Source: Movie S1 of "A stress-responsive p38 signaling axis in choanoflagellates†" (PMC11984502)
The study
The authors treat cultures of the choanoflagellate Salpingoeca rosetta, a close living relative of animals, with a library of human kinase inhibitors to ask what kinases do in its cell physiology. The cells are grown together with their prey bacterium, Echinicola pacifica.

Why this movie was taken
Glesatinib, which inhibits select receptor tyrosine kinases in humans, was one of four inhibitors chosen for closer study. Here wild-type cells in 10 µM glesatinib are imaged live; a separate movie shows the vehicle (DMSO) control. Single panel, greyscale, differential interference contrast with a 100× oil objective; no fluorescent marker. White arrowheads, at fixed positions, mark three cells to follow. The printed clock runs from 0 to 220 min over 45 frames, about 5 min apart; the supplement instead gives the length as 2 h 40 min, and this mismatch is unexplained. When the drug was added relative to 0 min is not stated. Scale bar 5 µm.

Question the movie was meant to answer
What happens, if anything, to the appearance and behaviour of individual cells over time in glesatinib?

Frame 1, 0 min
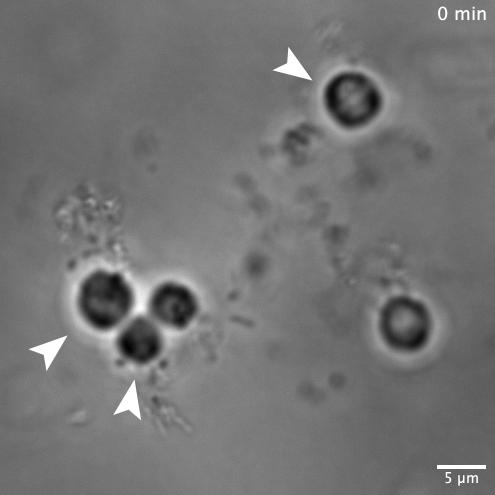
Each round body is a single *Salpingoeca rosetta* cell, about 4.5 to 6 µm across. Normally such a cell beats one apical flagellum to draw water through a collar of actin-filled microvilli, traps bacteria there and engulfs them. This feeding supports growth and division. Choanoflagellates also carry a rich set of tyrosine kinases, many with receptor-like architecture, but what most of them do is poorly known. Glesatinib probes whether blocking some of them alters cell shape, survival or division; any effect could also come from off-target binding, so the DMSO movie matters.

At the clock's start all five cells look intact, with smooth, compact outlines and no obvious blebs or swelling. Three sit touching, probably sisters from recent divisions or part of a small colony, and two are solitary. Rod-shaped objects about 2 µm long nearby are probably *Echinicola* prey. Granular patches lie beyond several cells, on the outward side of the marked cells in the trio, where collars would be expected if those cells face outward; they may be prey gathered by feeding currents, though loose bacterial clumps would look similar. Collars and flagella are not clearly resolved, so feeding cannot be judged. Because the time of drug addition is unknown, this is not necessarily an untreated baseline.

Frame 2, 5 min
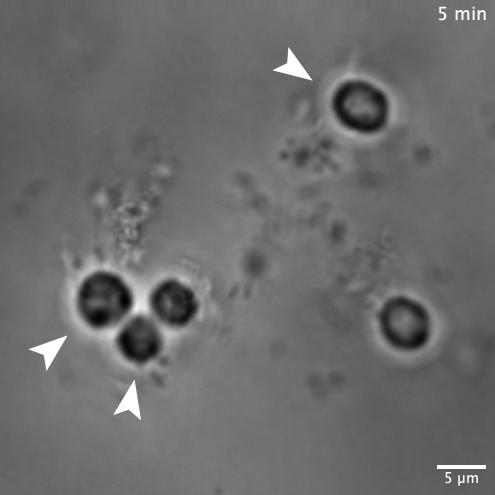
All five cells keep compact, smooth outlines, so this interval shows no lysis, blebbing or division. The marked solitary cell shifts by about 1 µm and looks slightly more oval. It probably tilted or rolled, being loosely held, since one small change in profile is weak evidence for a drug effect on its cortex.

The material around the cells is more mobile. The granular patch above the trio shifts several micrometres, much of the one beyond the lower marked cell disappears, and the clump beside the solitary cell loosens. Several blurred bodies between the cells barely move, so the whole field is not drifting. Local flagellar currents could be stirring loosely held prey, though bacterial gliding or diffusion would also fit. This weakens the earlier idea that these patches mark stable prey catches on collars.

Faint fine lines now edge the unmarked trio cell and the solitary marked cell, possibly microvilli or a flagellum, but flagellar beating and prey uptake remain unresolved.

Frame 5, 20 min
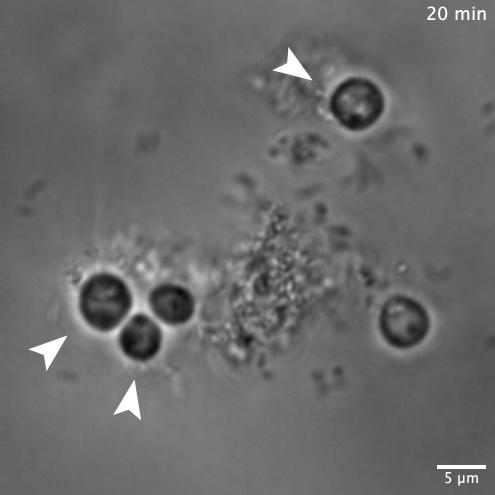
All five cells stay intact and undivided through 20 min, so glesatinib has caused no obvious swelling, blebbing or lysis yet. The marked solitary cell has returned to a round profile, which supports the earlier reading that it tilted rather than changed its cortex. The larger marked trio cell keeps a pale band across its middle. The band was already present at 5 min, so it is probably an organelle or vacuole, and there is no furrow to suggest cytokinesis.

The prey around them is reorganising instead. A loose granular mass, probably bacteria with debris, appears between the trio and the unmarked solitary cell by 15 min, then spreads to about 15 µm and shifts toward the trio. Bacterial growth is far too slow for this, so the material must have been carried in or settled into focus. Flagellar currents could be drawing it in, since several nearby rods stay put, but passive drift of a loose clump also fits. Faint straight lines beyond the larger trio cell may be collar microvilli or a flagellum; no engulfment is resolved.

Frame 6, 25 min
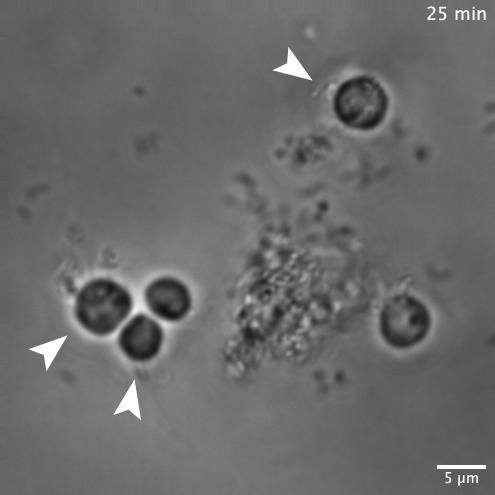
The cells remain intact and undivided, with no blebs, swelling or furrow at 25 min. The larger marked trio cell has lost its pale band and become rounder and more mottled inside. An organelle or vacuole probably moved, or the cell rolled and brought a different plane into focus. Rolling fits the slight pivot of this cell and the unmarked trio cell around the lower one, which barely moves. The three stay in close contact, so the pivot does not separate them.

The loose bacterial mass has reversed direction, pulling back about 3 µm from the trio toward the unmarked solitary cell and becoming more compact, while the haze above the trio and beside the marked solitary cell has largely cleared. This weakens the earlier suggestion that currents from the trio were drawing the mass in. Shifting flows or passive drift could explain it, and fixed rods nearby again argue against whole-field motion. Small granules remain at the larger trio cell's outer edge, perhaps attached prey, but no uptake is resolved.

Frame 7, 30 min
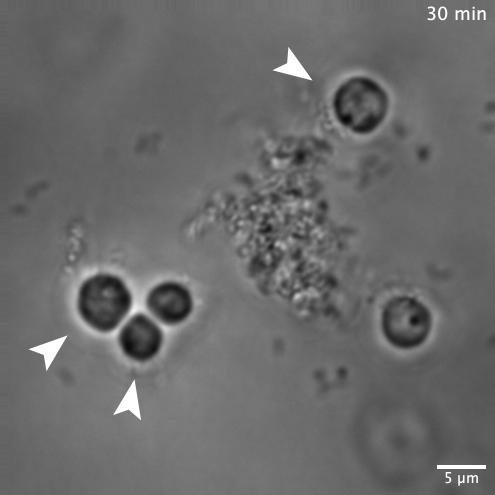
All five cells remain intact and undivided, with no blebs, swelling or furrow, so 30 min of recorded exposure to glesatinib has not visibly damaged their surfaces. The trio stays in close contact, and its two upper cells shift by less than 1 µm. The mottling inside the larger marked trio cell and the marked solitary cell is rearranged. Moving vacuoles and organelles, or slight rolling, could both do this.

The loose bacterial mass moves about 7 µm away from the gap beside the unmarked solitary cell toward the marked one, nearly meeting granules at that cell's edge, and trails a short arm toward the trio. Nearby rods stay put, so local flow is likely. The marked solitary cell's flagellum could contribute, but the mass has reversed before, and passive drift remains possible.

The granules at the larger trio cell's outer edge now lie in a loose string above it, which weakens the idea that they were firmly attached prey. Uptake is still unresolved. The faint ring below the unmarked solitary cell is probably another cell out of focus.

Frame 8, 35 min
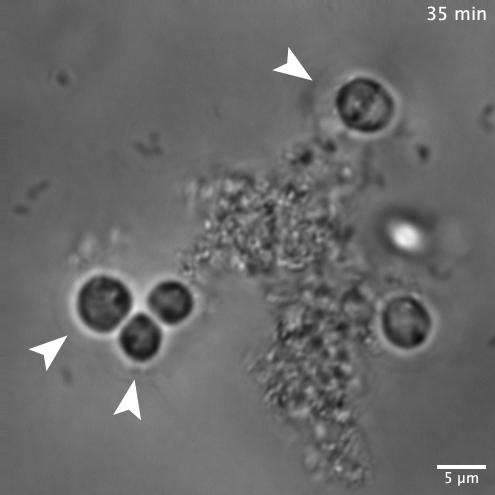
The five cells ride out another interval intact and undivided, still without blebs, swelling or a furrow, and the trio stays in close contact. Inside the unmarked solitary cell, a dense granule goes from near the centre to the edge as the outline becomes slightly oval. The granule may be a food vacuole or another organelle moving, but a small roll of the cell would explain both changes.

The loose bacterial mass has stretched from about 19 to 35 µm. It now reaches the side of the unmarked solitary cell, and a thin arm nearly touches the unmarked trio cell. Growth cannot do this in 5 min, so material was probably pulled out by flow or came into focus. Nearby rods again hold still. Spreading toward several cells at once could reflect competing flagellar currents, but passive drift remains possible, and contact is not proof of capture.

The out-of-focus ring is gone, and a bright blurred body appears above the unmarked solitary cell; whether they are the same object is unclear.

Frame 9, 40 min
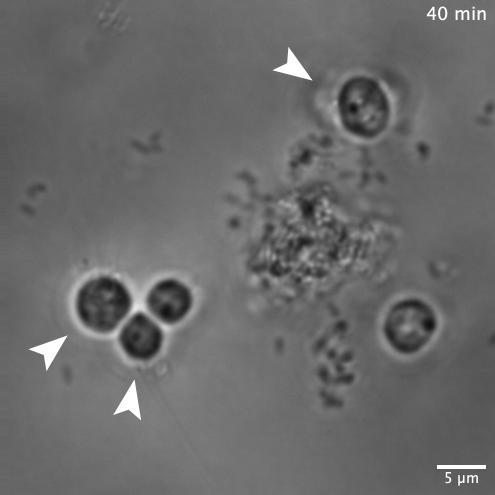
All five cells remain intact and undivided at 40 min. The marked solitary cell has become oval again, about 5 by 6 µm. It took a similar profile at 5 min and later rounded up, so reversible tilting is likelier than a lasting cortical change, though a brief shape change is possible. In the unmarked solitary cell, the dense granule has moved along the edge, which fits continued slow rolling.

The bacterial mass has pulled back from both the trio and the unmarked solitary cell, shrinking from about 35 to 15 µm. Its lower half is gone, exposing a small group of separate rods, probably surface-attached *Echinicola*. Such rapid withdrawal means neither cell had held the mass firmly, and flow or a focal shift explains it better than feeding.

A faint straight line about 10 µm long now runs outward from the lower marked trio cell. It may be a flagellum or another thin projection, but beating cannot be judged from it.

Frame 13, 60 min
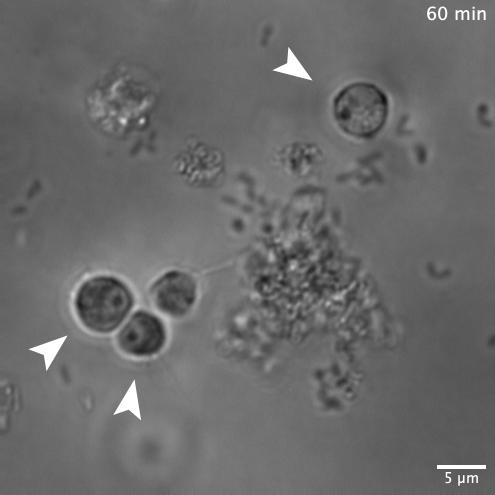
The clearest change is the loss of the unmarked solitary cell from view. Intact at 45 min, it slides about 5 µm by 50 min, stretched into a teardrop with a pale, narrow end, and is gone by 55 min. It probably detached and swam or was carried away; no lysis is seen, though its fate is unknown. The narrow end is probably its collar region, since intact cells in the DMSO movie take similar teardrop shapes, but a cortical deformation remains possible.

The three marked cells stay intact and undivided. The marked solitary cell shows a bright refractile patch inside at 45 min that is gone by 50 min, keeps one pointed corner through 50 min, and is round by 60 min with a paler, more evenly granular interior. Cell interiors have lost contrast generally since 40 min: by about a quarter to a third in the two marked trio cells, and by about half in the marked solitary and unmarked trio cells. A small focal shift probably explains the shared part; the extra loss could be rolling or early cytoplasmic dilution. The unmarked trio cell also shifts about 1 µm away from its neighbours and extends a fine line toward the bacterial mass, probably a flagellum or filopodium.

A granular body that arrived beyond the trio by 50 min is about 7 µm wide at 60 min, with smaller ones nearby. They may be bacterial clumps or remains of lysed cells; none came from a marked cell.

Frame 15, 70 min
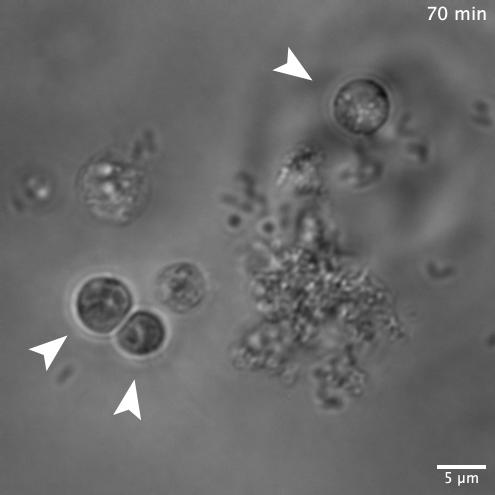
The unmarked trio cell has apparently lysed, the first clear death among the followed cells. At 60 min it was compact and still rimmed. By 65 min its outline is drawn into a pear shape, with a clear, organelle-free bulge where the membrane has probably lifted off the cytoplasm. By 70 min it is a round, pale, granular ghost with almost no rim, as expected if its membrane became leaky and soluble cytoplasm was diluted. The ghost is about 5 µm across, against 4.4 to 4.5 µm for the intact cell, so water has probably entered as the barrier failed. This cell had lost more contrast than its neighbours by 60 min, which was therefore probably an early sign of failure, and its fine line is gone.

The marked solitary cell may be weakening too: its dark inclusion is hard to see, its interior is bright and grainy, and its rim is weaker. But the two marked trio cells also pale over the same 10 min while keeping smooth outlines and contact, so much of this is probably a shared focal change. The outline of the solitary cell holds, and its state is uncertain. The large granular body drifting toward the trio resembles the ghost, favouring cell remains over bacteria. None of the intact cells in the DMSO movie turns into such a ghost, which supports a drug effect, though that is a single separate field.

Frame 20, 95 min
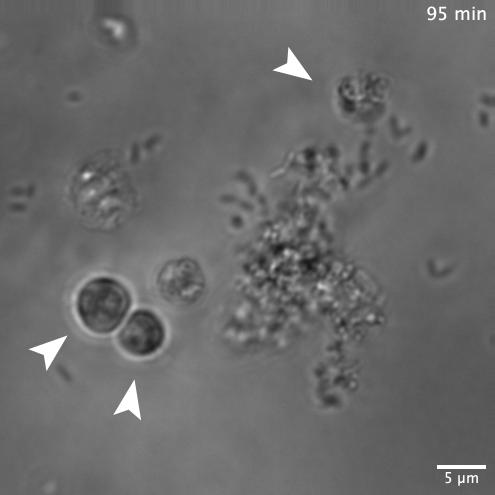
The marked solitary cell has apparently lysed, the second clear death among the followed cells. It kept a round outline and continuous rim through 90 min, then lost both within one 5 min interval. What remains at 95 min is a ragged cluster of coarse granules about 5 µm across. Nearby bacteria are sharply focused, so blur does not explain it. Its earlier grainy look is only weak evidence of slow failure: it was palest around 70 to 85 min and had partly recovered contrast, with its dark inclusion visible again, by 90 min. Membrane rupture was therefore abrupt, whether or not slower damage came first.

Its pale phase was shared. The two marked trio cells were also palest at 80 min and by 95 min have regained about the contrast they had at 60 min, with rims and contact intact and no furrow. Reversal in separate cells suggests a small focal change, although a transient change in the cells is possible.

The lysed trio cell persists as a pale ghost of about 5 µm, a little smaller than its 5.3 to 5.7 µm at 80 min, so residual membrane, cortex or extracellular coat probably holds its contents together. Deaths are asynchronous even in close contact, suggesting that cells differ in susceptibility. If glesatinib is the cause, target inhibition and off-target toxicity both remain possible.

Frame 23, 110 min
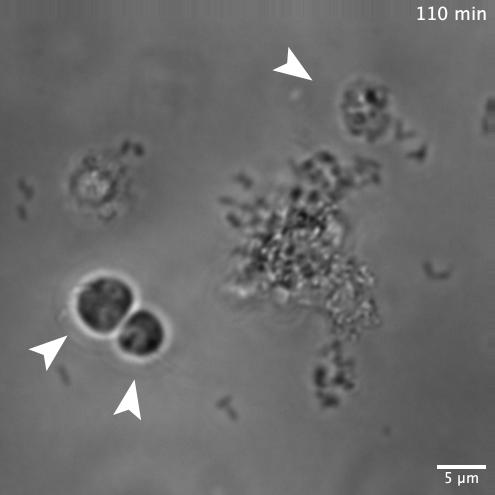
The two marked cells still touching each other survive this interval, keeping dense interiors, smooth outlines and no furrow or blebs. Their brighter halos could reflect rounding or a small focal shift, so they are not evidence of damage.

The ghost of their dead neighbour holds its round outline at 100 min, then is gone by 105 min without leaving fragments. It probably detached and floated off, because the adhesion that kept it beside its neighbours had weakened; complete disintegration between frames is also possible.

The marked solitary cell's remains do not disperse. They form a cluster of coarse granules about 5 by 6.5 µm with a rounded boundary, so the raggedness at 95 min did not mean the envelope was wholly lost. Residual membrane, cortex or coat probably still holds the vesicles and organelles together. The granular body above the survivors now shows a compact core of about 5 µm with loose granules around it, consistent with decaying cell remains, though its origin is unproven.

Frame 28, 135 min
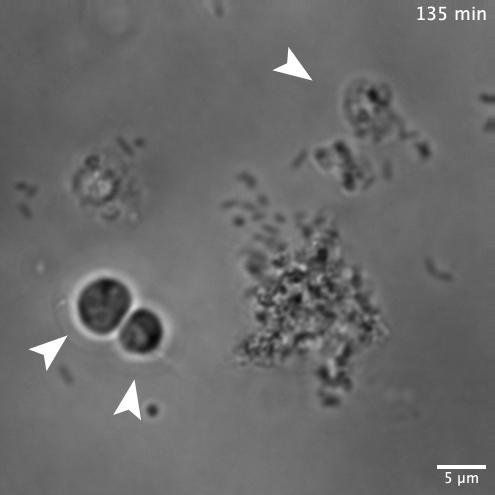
The two touching marked cells survive another 25 min with dense interiors, bright rims and no blebs, furrow or visible swelling. Neither shows the clear bulge that preceded lysis in their lost neighbour. The absence of division is expected so far, because in the DMSO movie the first followed cell divides only at about 150 min. From 125 min, faint fine lines show at their outer edges, possibly microvilli, filopodia or a flagellum. The line at the lower cell is probably not new, since a similar straight line left the same side at 40 and 100 min; it comes and goes from view and differs in angle.

The dead marked cell decays slowly by comparison. Its remains become paler, especially beside the persistent dark inclusion, while a faint rounded boundary stays, suggesting gradual loss of contents from a residual envelope. The granular body near the survivors changes little.

The bacterial mass shifts several micrometres away from the dead solitary cell, separating from a smaller clump and exposing rods that hold their places. It moves long after that cell's lysis, so that cell's flagellum is not needed; survivors' currents, gliding bacteria or drift remain possible.

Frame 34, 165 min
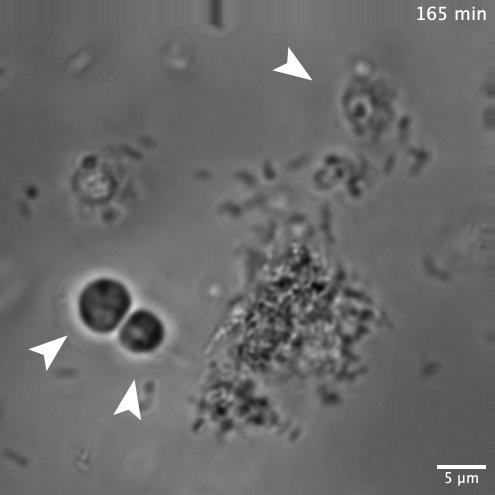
The two touching marked cells remain intact at 165 min, 70 min after the second followed cell lysed, with dense interiors, bright rims and no furrow, blebs or swelling. Glesatinib therefore has not visibly pushed them toward the lysis seen in their neighbours, though survival alone does not show normal physiology.

Feeding still looks uncertain. At 145 min an arm of the bacterial mass comes right up to the lower marked cell, but by 150 min it has withdrawn, so the cell did not hold much of it and no engulfment is resolved. A faint line at this cell's outer edge keeps roughly the same position across several frames, which suits a filopodium or a stalled flagellum better than a vigorously beating one. Later, fine streaks edge the mass and a separate clump lies below it at 165 min, probably loose material rearranged by flow or drift.

In the dead marked cell, the dark inclusion now looks ring-like, perhaps a vesicle turning or degrading inside the residual envelope.

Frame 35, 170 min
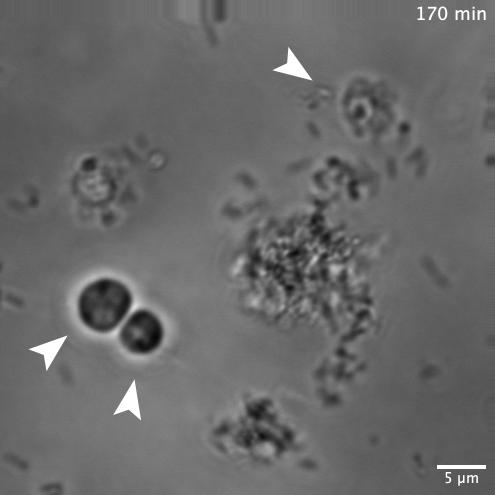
The two touching marked cells come through another 5 min dense, rimmed and undivided, with no sign of the paling that preceded lysis in the unmarked trio cell. The faint line at the lower cell's outer edge is still in about the same place, which again suits a filopodium or a quiet flagellum.

The bacterial mass splits further from its lower clump. Its bulk pulls back about 4 µm toward the rods near the dead marked cell, while the clump moves about 3 µm the other way. A string of rods stays behind at its far side, probably surface-attached. Opposite movements rule out uniform drift and suggest loosely joined aggregates pulled by local flow, or moved by gliding bacteria. The survivors have not captured the mass, and its streaks near them are gone.

The dead cell's remains keep their ring-like inclusion and rounded boundary. A bright bead at its edge is lost, perhaps a vesicle released or loose debris carried off.

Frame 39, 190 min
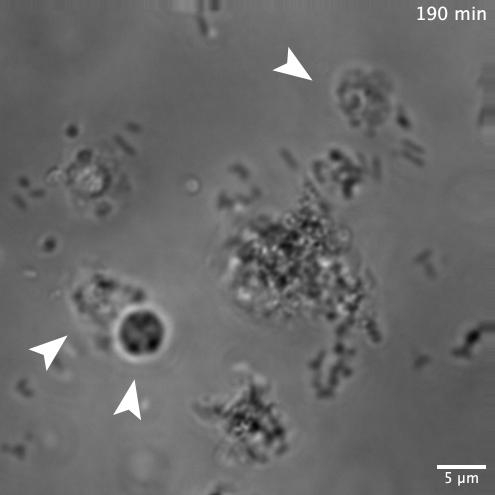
The larger marked trio cell has apparently lysed, the third clear death among the followed cells. It was still dense and bright-rimmed at 185 min, but by 190 min it has lost its rim and become a ragged, pale cluster of granules about 7 by 5.5 µm. Sudden membrane rupture, with loss of soluble cytoplasm and retention of vesicles and organelles, would explain this. It showed no clear paling beforehand, so its earlier dense look was not evidence that it was escaping the process that killed its neighbours.

The lower marked cell stays intact. Its flattened contact side has rounded up, probably because its neighbour no longer presses on it, and its interior is more mottled, from organelle rearrangement, rolling or early stress. At 185 min its fine line ran about 8 µm straight to the lower bacterial clump, but at 190 min it is not visible. A filopodium or quiet flagellum may have retracted, detached or left focus, and no prey uptake is resolved.

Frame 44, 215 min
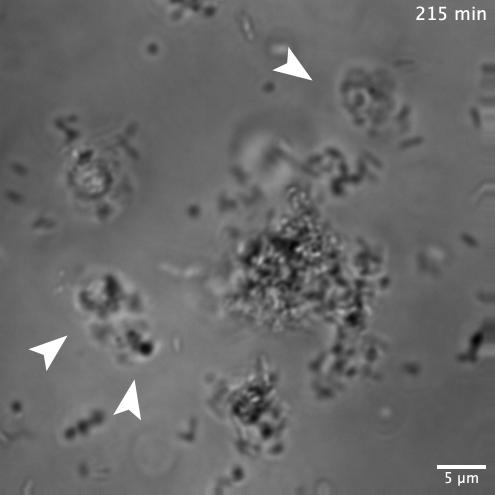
The lower marked cell has apparently lysed, so all three marked cells are now dead. It stayed round, about 4.5 to 4.7 µm wide, dense and bright-rimmed through 210 min, but by 215 min only a ragged cluster of granules about 4 µm across remains. Rupture within 5 min, without visible swelling after it rounded up or blebbing, suggests abrupt membrane failure with rapid loss of soluble cytoplasm. A dark body at the cluster's edge may be one of the dense inclusions seen inside the cell at 210 min. The mottling at 190 min lasted about 20 min, so it may have been early stress, but it was not clear evidence of imminent rupture.

Its neighbour's remains have drawn into a smaller clump with detached granules, probably as the residual envelope collapsed or lost material. Bacterial rods still look intact, though their walls could protect them. Four of the five original cells have lysed in view, at widely staggered times. In the DMSO movie none of the four starting cells is seen to lyse during 270 min of imaging, and three divide by 185 min. This contrast favours a glesatinib effect over death from imaging alone, though each condition is one small field and the target is not identified.

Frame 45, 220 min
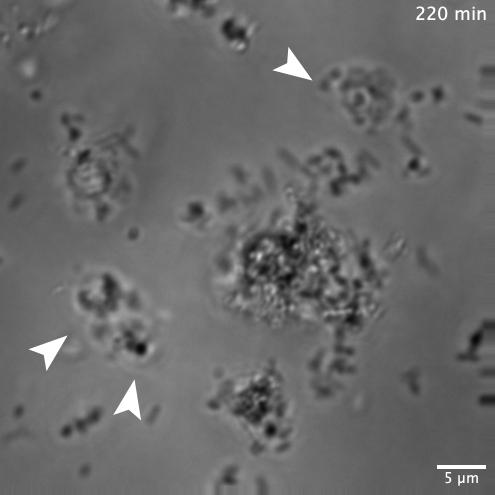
No followed cell recovers: the remains of all three marked cells stay rimless and granular at 220 min, which supports true lysis over a passing loss of focus. The most recently lysed cell keeps its dark inclusion at the cluster's edge, and the marked solitary cell's remains keep their ring-like vesicle. Rupture is therefore fast, within one interval each time, while breakdown of the leftover organelles and envelope is slow.

The bacterial mass still rearranges with no intact followed cell in view. Its upper lobe thins, its lower arm loses material, and a round granular body about 5 µm wide becomes distinct within it, perhaps cell remains or just packed bacteria. Currents from the marked cells are thus not needed; gliding bacteria, drift or flow from an unseen cell could move it. The large blurred body above the mass, possibly an out-of-focus cell, has gone, fate unknown. New granules beside the solitary cell's remains are probably arriving bacteria or debris.

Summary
*Salpingoeca rosetta* normally uses one flagellum and a microvillar collar to capture bacteria, and an intact plasma membrane and cortex maintain its compact body. In this movie five cells, three touching and two solitary, stay intact for about 45 min in glesatinib. The unmarked solitary cell then elongates and leaves view by 55 min, fate unknown.

The other four lyse one by one. The unmarked trio cell pales at 60 min, bulges at 65 min and is a granular ghost at 70 min; the ghost is wider than the intact cell, suggesting water entry, and is gone by 105 min. The marked solitary cell loses its rim between 90 and 95 min. The larger marked trio cell ruptures between 185 and 190 min, and the lower one between 210 and 215 min. Probably the membrane fails within minutes, releasing soluble cytoplasm, while vesicles and organelles persist much longer. All three marked cells pale until about 80 min and then regain contrast, probably from a small focal change, so paling alone does not forecast lysis. No cell divides, and no prey uptake is resolved. The bacterial mass keeps rearranging even after the marked cells die.

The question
The movie answers it well for appearance. All three marked cells change from compact, rimmed bodies to rimless granular remains, as expected for lysis: compare 0 and 30 min with 95, 190 and 215 min. At 220 min none has recovered. The 70 min frame shows the unmarked neighbour's ghost beside two intact cells, so timing varies between cells.

The DMSO movie supports a drug effect. None of its four starting cells is seen to lyse in 270 min, and three divide, at about 150, 160 and 185 min. Imaging stress alone is therefore an unlikely killer. The two marked cells still alive at 185 min in glesatinib had not divided, but this sample is too small to show a block. Behaviour is otherwise poorly answered, because flagellar beating and feeding are not resolved. The movie does not identify the target: in human cells glesatinib also acts beyond receptor kinases, for example on SMO and P-glycoprotein (PMC6494935). The unknown time of drug addition and the clock mismatch leave absolute delays uncertain.

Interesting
1. Cells of one touching trio die up to about 145 min apart. They may differ in cell-cycle stage, drug uptake or stress tolerance. The asynchrony is clear, but its cause is a guess and the sample is small. Many cells, synchronised or carrying a cell-cycle reporter, could be timed to death across doses.

2. One cell bulges and leaves a swollen ghost, whereas the three marked cells pass from rimmed body to ragged granules within one interval. This could mean two death routes, or one route sampled too coarsely. I am moderately sure of the difference in appearance. Second-scale imaging at controlled focus with a membrane-impermeant DNA dye, a membrane marker and a calcium or mitochondrial reporter would show the order of failure.

3. More separate rods are in focus at 220 min than at 0 min, some beside cell remains. Death need not be the cause: part of the early rise is focus, and rods also accumulate around live cells in the DMSO movie during its first 2 h. Feeding currents are known to gather surface bacteria near *S. rosetta* (PMC4012994). Escape from grazing or attraction to leaked nutrients remains possible, with low confidence. Labelled *Echinicola* could be counted with live cells, lysate, or glesatinib alone.

